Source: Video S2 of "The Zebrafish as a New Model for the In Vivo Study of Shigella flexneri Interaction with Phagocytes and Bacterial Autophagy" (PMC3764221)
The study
The authors inject Shigella flexneri into living zebrafish larvae and use live imaging to study how the bacteria interact with macrophages and neutrophils, and the role of bacterial autophagy.

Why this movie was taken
It films bacteria lacking a working type III secretion system (T3SS-, ΔmxiD), for comparison with wild-type Shigella filmed in another movie. A 72 hpf Tg(mpeg1:Gal4FF/UAS:kaede) larva was injected intravenously with about 6000 to 8000 DsRed-expressing T3SS- bacteria. Green (Kaede) marks macrophages; red (DsRed) marks bacteria; overlap looks yellow. Single panel of the caudal area, rostral to bottom right, dorsal to top right. White arrows numbered 1 to 6 mark tracked macrophages associated with bacteria. Each frame is a confocal maximum projection of 26 planes, 2 µm apart, taken every 1 min 23 s. The printed clock (h:min:s) starts at zero, 20 min after injection, and reads about 6 h 55 min in the last frame. Scale bar 20 µm.

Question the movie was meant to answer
What happens over time to the T3SS- bacteria and to the macrophages in this region?

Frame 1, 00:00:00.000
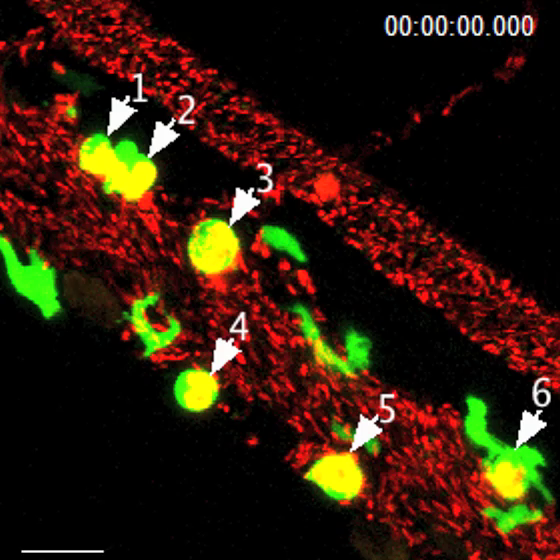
In the tail of this larva, blood-borne bacteria pass through a region patrolled by macrophages, which normally engulf particles into phagosomes, acidify them and digest the contents. Wild-type Shigella uses its type III secretion system to inject effectors, break out of the phagosome and, in mammalian macrophages, trigger death of the host cell. ΔmxiD bacteria cannot assemble a working secretion apparatus, so the movie tests how well macrophages clear Shigella, and survive doing so, without that weapon.

Twenty minutes after injection, DsRed bacteria are still abundant in the circulation. They fill the caudal artery dorsally, the broader venous plexus ventrally and a thin, probably intersegmental vessel running dorsally, while the tissue between artery and vein is largely free of them. Flowing bacteria may be caught in several planes of the projection, so their density is not a count.

Uptake is already well advanced: macrophages 1 to 6, along the venous side, carry heavy DsRed loads overlapping their Kaede. Cells 1 to 5 are mostly rounded, probably distended by their cargo, though rounding could also signal stress; cell 6 has Kaede-positive extensions around its load. Neighbouring macrophages remain elongated or branched with little DsRed, so uptake is uneven. Overlap in projection cannot by itself prove that every bacterium is internalised, nor whether it is alive.

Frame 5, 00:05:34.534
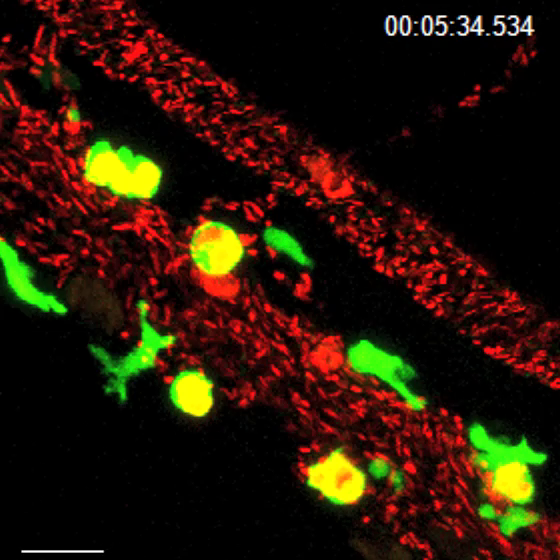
Over these five and a half minutes the heavily loaded and lightly loaded macrophages behave differently. Cells 1 to 5 hardly move and keep their Kaede and cargo, so none shows lysis. Cell 5's outline becomes knobbly and cell 6 reshapes its extensions, so at least these two still appear to be remodelling, which makes rounding as a sign of death less likely for them.

The lightly loaded macrophages are actively exploring. One near cell 4 opens its ring around a pocket of bacteria and becomes branched, with only small spots of overlap. It was probably probing, or wrapped around a vessel channel, rather than completing one large engulfment. Another, between cells 3 and 5, gathers into a compact body and shifts rostrally along the vein.

Compact DsRed masses without obvious Kaede become clearer beside cell 3 and behind the shifting macrophage. They may be bacteria inside Kaede-negative phagocytes, such as neutrophils, or clumps on the endothelium. Free bacteria remain abundant, so clearance is far from complete.

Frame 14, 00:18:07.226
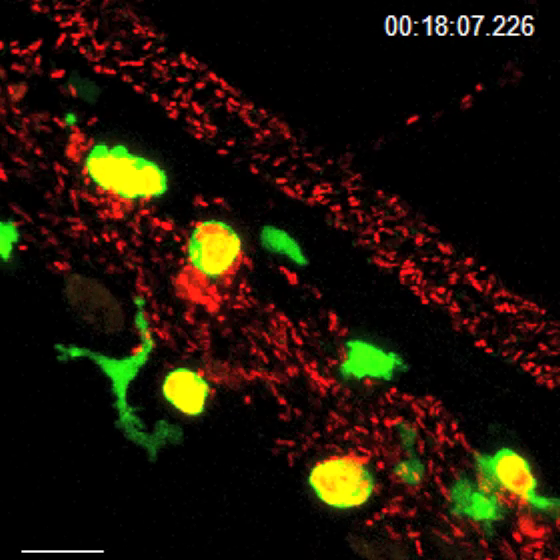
Bacteria are now leaving the circulation: free DsRed rods become sparser in both the caudal artery and the venous plexus. Uptake by phagocytes probably contributes, but trapping elsewhere in the body or by venous endothelium, which scavenges particles in zebrafish, could too.

Cells 1 to 5 stay in place and keep their Kaede and cargo, so none has visibly lysed. Cell 5 loses its knobs and becomes a smooth, slightly larger oval, probably packed by further uptake. Cells 1 and 2 press into one continuous outline, though projection cannot show whether they fuse. At cell 6, Kaede-positive material draws away from the load, so some of its "extensions" may belong to a neighbouring macrophage.

Lightly loaded macrophages remain motile. The one beside cell 4 sends a long process ventrally, while the one between cells 3 and 5 retracts its tail. The DsRed mass beside cell 3 spreads and changes shape, favouring a Kaede-negative phagocyte over a static clump, while one in the artery vanishes within a frame or two, probably detached by flow.

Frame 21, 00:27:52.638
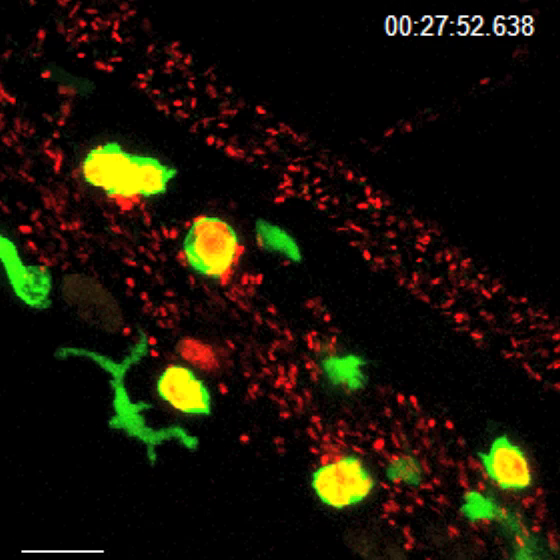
The DsRed mass beside cell 3 proves to be a mobile assembly. It grows, then from about 22 min stretches rostrally and separates into several bodies, which are gone from that spot by 27:52. This fits Kaede-negative phagocytes, probably neutrophils, crawling away or being carried off by flow, although a loose clump breaking up remains possible. The macrophage between cells 3 and 5 reaches toward these bodies, briefly overlaps DsRed at its tip, then retracts without a large load, so it did not take them up wholesale. A smooth DsRed body remains next to cell 4, perhaps another loaded phagocyte.

Cells 1 to 6 remain intact. Cell 3's DsRed is increasingly concentrated in a central zone, possibly as phagosomes merge or pack together. Cell 4 forms a Kaede-rich rostral edge and cells 1 and 2 regain a two-lobed outline, arguing against complete fusion. Free bacteria keep thinning in both vessels, while another, lightly loaded macrophage pushes in from the caudal side.

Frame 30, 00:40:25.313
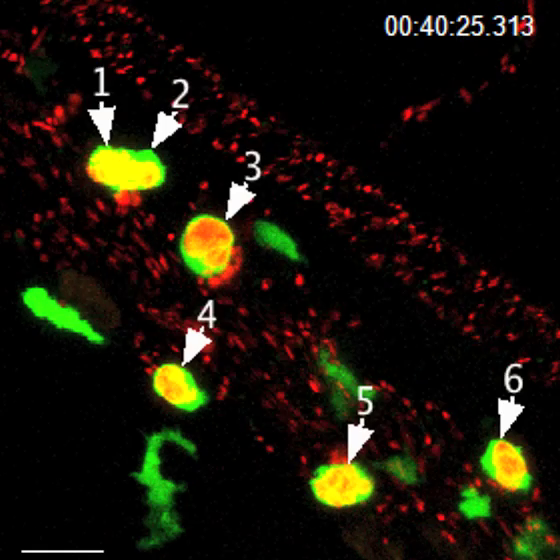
Cell 3 seems to be reorganising its cargo: a large, rounded DsRed-dominated zone now fills most of it, with smaller lobes below and Kaede pushed to a thin rim. Probably phagosomes are fusing or packing together and excluding cytoplasmic Kaede. An intact rim suggests the cell is still alive; persisting DsRed, a stable protein, does not show that the bacteria are. Cells 1, 2, 4, 5 and 6 also keep Kaede and cargo, cell 2 retracts its pointed edge, and cell 4 spreads its Kaede edge over several rods at 37 to 39 min, so it is probably still taking up single bacteria.

Lightly loaded macrophages keep patrolling. The caudal one touches a DsRed spot, then stretches rostrally along the ventral edge of the vein without gaining a visible load. The branched one withdraws its arms and moves ventrally from cell 4, still nearly empty. The one between cells 3 and 5 elongates along the vein and dims, perhaps by flattening or changing depth.

Kaede-negative DsRed bodies stay close to the loaded macrophages: the one beside cell 4 holds its place throughout and another gathers against cell 3. Free bacteria continue to thin, especially in the artery.

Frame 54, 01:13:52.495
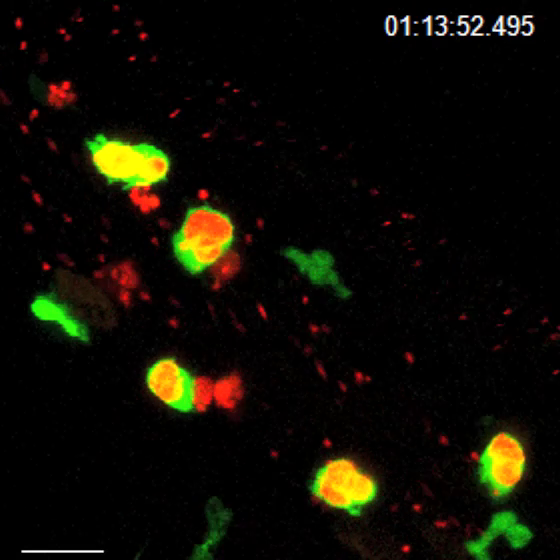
Bacteria are now largely cleared from the blood here. Free DsRed rods fall steadily rather than suddenly, to roughly a third of their number between 0:42 and 1:13, leaving few in the vein and only scattered ones in the artery. Long DsRed streaks along the vein at 51 min suggest blood was still flowing, so a stopped circulation is an unlikely explanation.

As they thin, granular, cell-sized DsRed bodies lacking Kaede become prominent below cell 2, beside cell 3 and next to cell 4. The one near cell 4 approaches it from 46 min, and two bodies are present by 1:03. Their size, granularity and movement favour loaded phagocytes, probably neutrophils. Cells 2 and 4 briefly extend processes toward these bodies without visibly engulfing them.

The DsRed-dominated, lobed cargo seen in cell 3 is now clear in cells 4, 5 and 6 too, consistent with phagosomes merging or packing together. All six keep a Kaede rim and several reshape their edges, so none shows lysis. Lightly loaded macrophages still patrol; the branched one leaves ventrally.

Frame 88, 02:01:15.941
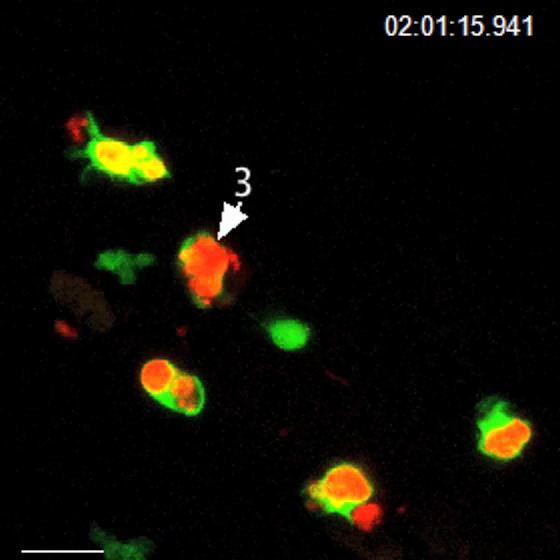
Macrophage 3 starts to break up, the first sign here of a loaded host cell dying. Until 1:52 Kaede lines its lobed cargo. At 1:55 Kaede gathers in a bud at its margin, by 1:58 the bud hangs on a thin strand, and by 2:01 it is a separate bright body about 25 µm rostral, while only a thin, patchy rim remains around bulging DsRed lobes. The Kaede in that body roughly matches what the cell loses, so it is more likely shed cytoplasm than a visiting macrophage, though a visitor hidden by overlap cannot be excluded. The neighbours keep their Kaede, so bleaching is unlikely. Death without a working T3SS would mean that this weapon is not strictly required; overload or failed digestion are possible causes. A dimmer, lightly loaded macrophage crawls around cell 3 just beforehand and moves off caudally, with no evidence that it caused the change.

Cell 4 appears to engulf the nearer Kaede-negative body: from 1:22 Kaede extends around it, and it ends as a granular compartment inside the cell's rim, although a lightly loaded macrophage sliding along cell 4 then may add to that Kaede. The other body travels about 30 µm to cell 5 in half an hour and skirts its edge, supporting a crawling phagocyte, probably a neutrophil.

Free bacteria are nearly gone. Cells 1, 2, 4, 5 and 6 remain intact, and cells 1 and 2 extend processes.

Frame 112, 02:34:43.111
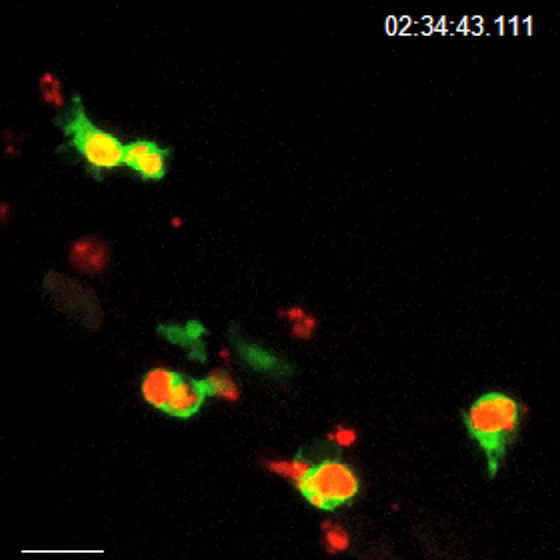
Macrophage 3 leaves. By 2:04 it has come off its long-held site, with the movie's arrow still following it, and it moves rostrally along the vein as a rounded, lobed DsRed mass with a Kaede cap, reaching the edge of the field by 2:12. It covers about 75 µm in its first eight minutes, roughly 9 µm/min, several times faster than the crawling phagocytes here, and it smears within frames, so it was probably dislodged and carried or rolled by venous flow. Having lost most of its rim it may be dying, but the remaining Kaede argues against full lysis. The shed Kaede-rich body is gone by 2:02, swept away or burst. A granular, Kaede-negative body stays behind and changes shape; it is probably a separate phagocyte that had been pressed against cell 3.

Kaede-negative loaded bodies, probably neutrophils, now gather around the remaining loaded macrophages. One reaches cell 4 at 2:29, and by 2:34 cell 4 extends a Kaede process over it, perhaps beginning a second engulfment. Others cluster around cell 5.

Cells 1, 2, 4, 5 and 6 keep Kaede and cargo. Cells 1 and 2 pull into distinct bodies joined by a narrow contact, and cell 6 reshapes repeatedly, so heavy loads have not stopped their motility.

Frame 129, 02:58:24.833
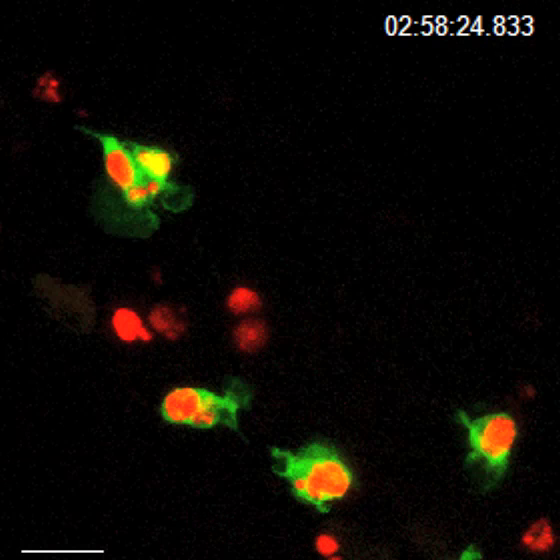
Contact between a loaded macrophage and a loaded Kaede-negative cell does not always end in engulfment. Cell 5 extends a process and by 2:43 cups one DsRed body, but by 2:47 its process is empty and a DsRed body lies free nearby, so the target probably slipped away, as a motile neutrophil could. Cell 4's suspected second engulfment also stays unproven: its target breaks up or moves off, and some DsRed could have been taken in. A lightly loaded macrophage crawls from cell 4 to cell 5, touching both without gaining a large load.

Loaded cells also move through quickly. At 2:45 a blurred body carrying both DsRed and Kaede passes just rostral to cells 1 and 2, and a long DsRed smear appears farther rostrally, as cells moving with the flow would make. The pair loses too little DsRed to account for it, so it is probably a passing macrophage. Two rounded Kaede-negative bodies settle dorsal to cell 4 at 2:47 and two more at 2:54. Some glow diffusely, perhaps because DsRed has leaked from degraded bacteria into a host cell, alive or dying.

In cell 1, Kaede overlap with the cargo drops between 2:43 and 2:47, matching the earlier change in cells 3 to 6. Cells 1 and 2 draw together, with a faint Kaede sheet beside them, either their lamella or another macrophage. No loaded macrophage visibly lyses.

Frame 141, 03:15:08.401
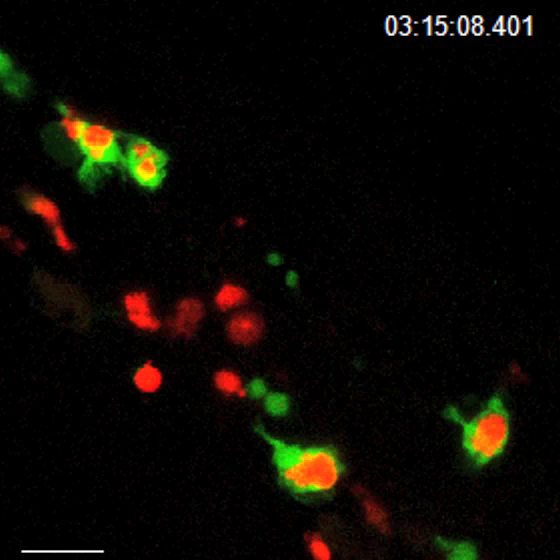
Macrophage 4 breaks apart, the clearest host-cell death so far. At 3:01 it still has a process and Kaede around its cargo. From 3:02 its Kaede draws off into lobes on the rostral side, leaving the cargo nearly bare by 3:04, much as Kaede left macrophage 3; by 3:06 the cargo has shifted about 15 µm rostrally and dorsally and is coming apart. From 3:08 there remain two smooth Kaede-positive spheres beside a smaller, Kaede-negative DsRed body, while about two thirds of the DsRed load is no longer there, probably carried off. Because the spheres keep their Kaede, they are probably membrane-bound fragments, more like apoptotic bodies than outright lysis. This supports death without T3SS, perhaps from overload or undegraded bacteria, and shows that some Kaede-negative bodies I called neutrophils could be macrophage remains.

Cell 5 extends a process toward cell 4 before it fragments, but has not engulfed the debris by 3:15. The four bodies dorsal to cell 4 mostly stay put, as debris or dying cells would. Cell 2 now shows DsRed-dominated cargo too, yet cells 1, 2, 5 and 6 remain intact and motile.

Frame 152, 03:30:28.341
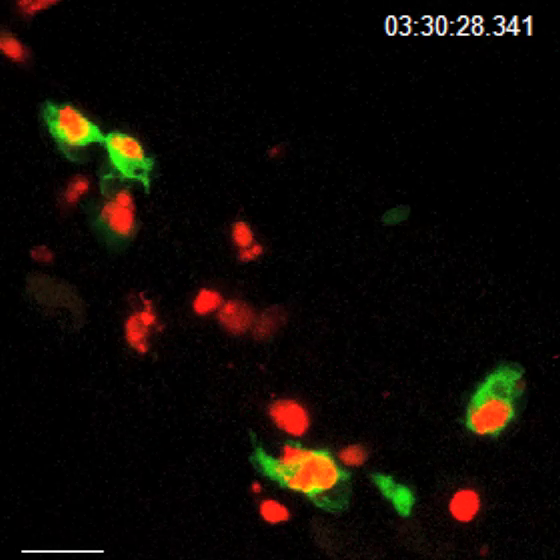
Macrophage 4's remains disperse. By 3:17 its two Kaede spheres are replaced by a single one, by 3:20 only a dim patch lies nearby, and this is gone by about 3:25. The fragments probably lost membrane integrity, drifted away or were taken up unseen. The Kaede-negative body beside them moves steadily to cell 5, reaching its process by 3:25. DsRed then abuts cell 5's Kaede margin, perhaps the start of uptake, while other DsRed bodies gather around it.

Some Kaede-negative bodies are clearly motile. One elongates, crawls at roughly 3 µm/min past the cell 1–2 pair, touches a process at 3:23 and leaves unengulfed, as a neutrophil might. The granular body caudal of the resting group instead loosens, with rod-like DsRed spilling outward, then compacts, so it may be a failing phagocyte.

Cells 1, 2, 5 and 6 remain intact. Cell 6 pushes its cargo to one end and forms a Kaede-poor vacuole. A dim macrophage approaches cells 1 and 2 and overlaps a DsRed body, with uptake unproven.

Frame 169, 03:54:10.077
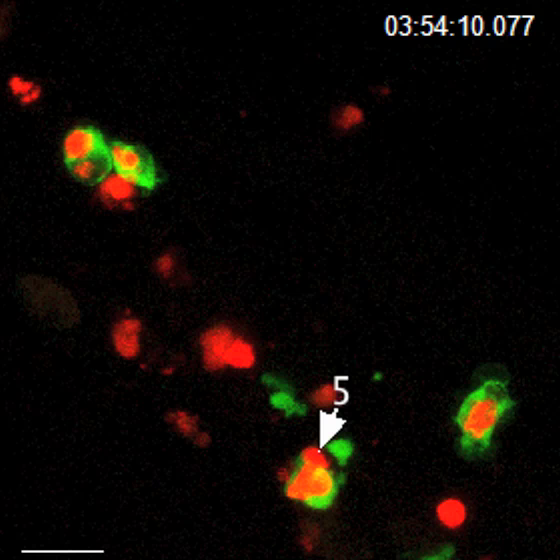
Macrophage 5 is probably beginning to fail. Until about 3:43 it still extends a broad caudal process; by 3:48 it has contracted around angular cargo, with thin spikes that look like retraction fibres. By 3:54 the process has gone, Kaede is confined mainly to one side, and DsRed lies exposed on the other. A rounded Kaede lump beside it could be shed cytoplasm, as in macrophages 3 and 4, although another macrophage had been touching this cell. Retraction alone is not proof of death, and some exposed DsRed may belong to adjoining bodies.

Macrophage 1 instead rounds against cell 2 and shows a second, Kaede-rimmed compartment holding weaker DsRed. It may have engulfed debris or another cell, but a swelling phagosome is also possible. A bright Kaede-negative body shifts along both cells and stays outside, while the dim macrophage leaves caudally without a large load.

The supposedly resting bodies rearrange and cluster, so at least some are probably motile phagocytes. Macrophage 6 stays intact and reshapes.

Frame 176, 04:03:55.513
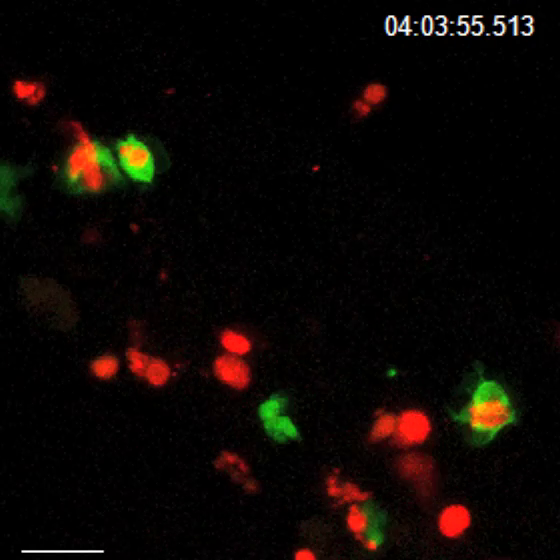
Macrophage 5 is lost. At 3:55 it has slid about 10 µm rostrally and rounded up, and Kaede and DsRed overlap diffusely across it, perhaps because phagosome and cytoplasmic contents are mixing. By 3:57 it is gone from its site. In that frame alone a large DsRed body edged by Kaede lies about 15 µm farther rostrally, at the edge of the field, probably the cell or its cargo being carried off as macrophage 3 was. The Kaede lump beside it has gone too, while a DsRed body that had been attached to it stays behind. A dim macrophage, already at the edge of the field before the loss, moves into the vacated site, where granular DsRed gathers. The moment of lysis is not seen, so detachment of a living cell remains possible.

Macrophage 1 keeps its two compartments. At 4:04 a DsRed body lies across it and blurs its outline, probably the Kaede-negative cell that had been approaching since 3:59 and is now crawling over it.

The bright body below cells 1 and 2 elongates and leaves, as a neutrophil could. Other Kaede-negative bodies converge between cell 5's former site and cell 6. The nearly empty macrophage there repeatedly changes shape and touches DsRed debris, without gaining a visible load. Cells 2 and 6 remain intact.

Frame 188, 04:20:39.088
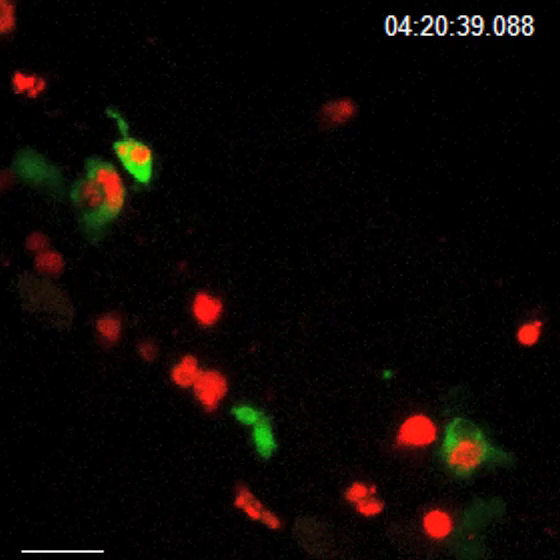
Macrophage 1 stays alive: by 4:05 its Kaede rim and both compartments are distinct, and by 4:20 the cell has shifted rostroventrally away from macrophage 2, with DsRed curving around a weaker compartment. Its dimmer, diffuse Kaede leaves its health uncertain. Macrophage 2 stays compact and extends a thin process from about 4:12.

The nearly empty macrophage probes the Kaede-negative cluster, touching it at 4:12 and overlapping it at 4:15, then withdrawing without a visible load. One contacted body moves about 9 µm caudally by 4:18, as a living phagocyte might, so contact again fails to become engulfment.

Macrophage 6 slides about 10 µm ventrally beside a bright DsRed body. Its Kaede weakens from 4:18, possibly early failure, though a change of depth or shape could also dim it. The dim macrophage at cell 5's former site travels rostrally.

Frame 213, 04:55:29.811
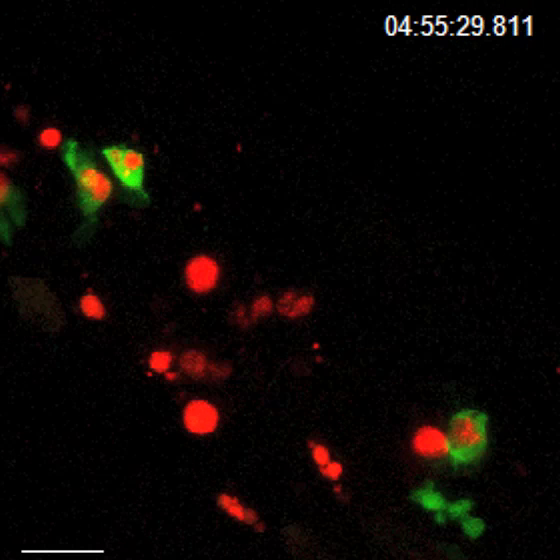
The three surviving tracked macrophages are coping with their loads. Macrophage 6 keeps a distinct Kaede rim and ends compact, so the early failure I suggested from its dimming is not supported. A bright DsRed body stays pressed against it, overlapping its edge at 4:38, but remains outside. Macrophage 1 loses its weaker second compartment from about 4:31, through digestion, expulsion or departure of an overlying body, and by 4:55 stretches processes from both ends. DsRed bodies crowd macrophage 2 at 4:38 and have left by 4:55 without obvious uptake.

The nearly empty macrophage crawls about 50 µm rostrally, ending below macrophage 6. It touches DsRed bodies on the way but gains no visible load.

Two Kaede-negative bodies near the cluster become smooth spheres about 8 µm across and move little, while others are dim and granular or elongated and mobile. The spheres may be dying phagocytes filled with released DsRed, although living, rounded neutrophils remain possible.

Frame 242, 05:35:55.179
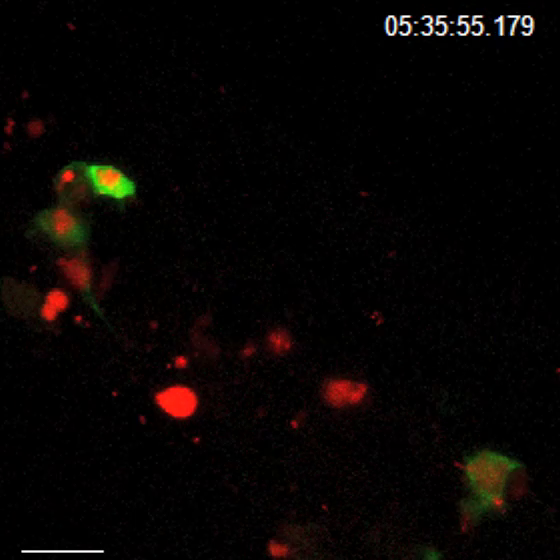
The remaining tracked macrophages stay alive and mobile while most Kaede-negative loaded cells leave or dim. Macrophage 6 crawls rostroventrally, sends out a process at 5:28 and still has a Kaede rim. Its Kaede and DsRed both fall by roughly a third while macrophage 2's Kaede does not, so sinking deeper or flattening explains its weaker cargo at least as well as slow digestion. The bright sphere beside it stays until 5:23 and is gone by 5:28 without macrophage 6 gaining a bright load, so it probably detached or burst rather than being engulfed.

A DsRed body lodges between macrophages 1 and 2 from about 5:02. It dims by 5:28, and by 5:35 a thin Kaede rim encloses a weak compartment, possibly uptake followed by degradation. Macrophage 1 extends ventrally onto another body, with engulfment unproven.

One dorsal sphere disappears by 5:02, while another stays nearly in place and becomes pointed. Granular bodies stretch to about 20 µm at 5:09 and move on, supporting crawling neutrophils. The nearly empty macrophage leaves ventrally.

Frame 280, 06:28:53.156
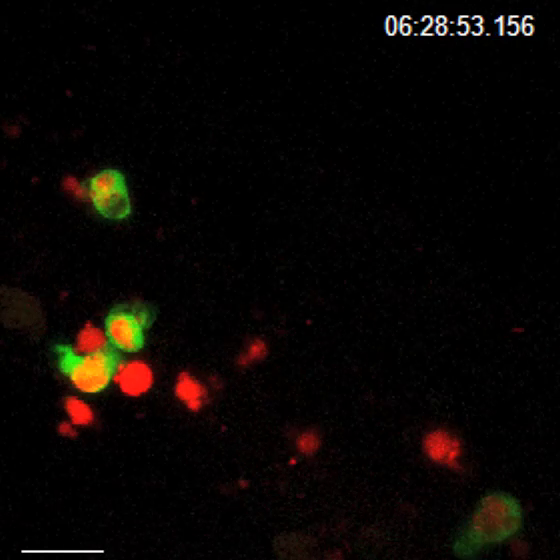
The surviving loaded macrophages remain motile, and loaded phagocytes now converge around macrophage 1. It stretches rostrally at 5:44, overlapping the DsRed body it was touching, and by 6:02 Kaede surrounds a compact cargo behind a long leading process. This is probably an engulfment, though the body could have left between frames. Macrophage 1 ends about 30 µm rostral of its starting place.

A newly visible, heavily loaded macrophage enters from the caudal-ventral side at 5:54. By 6:10 its Kaede-rich cytoplasm lies apart from its cargo, yet it keeps crawling, reaching macrophage 1 by 6:20, so this separation alone need not mean death. Kaede-negative bodies gather around both cells without clear uptake.

The bright sphere I thought might be dying moves about 20 µm between 5:44 and 5:54, then stretches and rounds again, favouring a live phagocyte, probably a neutrophil.

Macrophage 2 stays put. The weak compartment beside it lies within its Kaede outline by 5:44 and then persists, perhaps partly digested cargo. Macrophage 6 keeps a rim, but its Kaede and DsRed continue to fade together, so a change of depth is more likely than digestion alone.

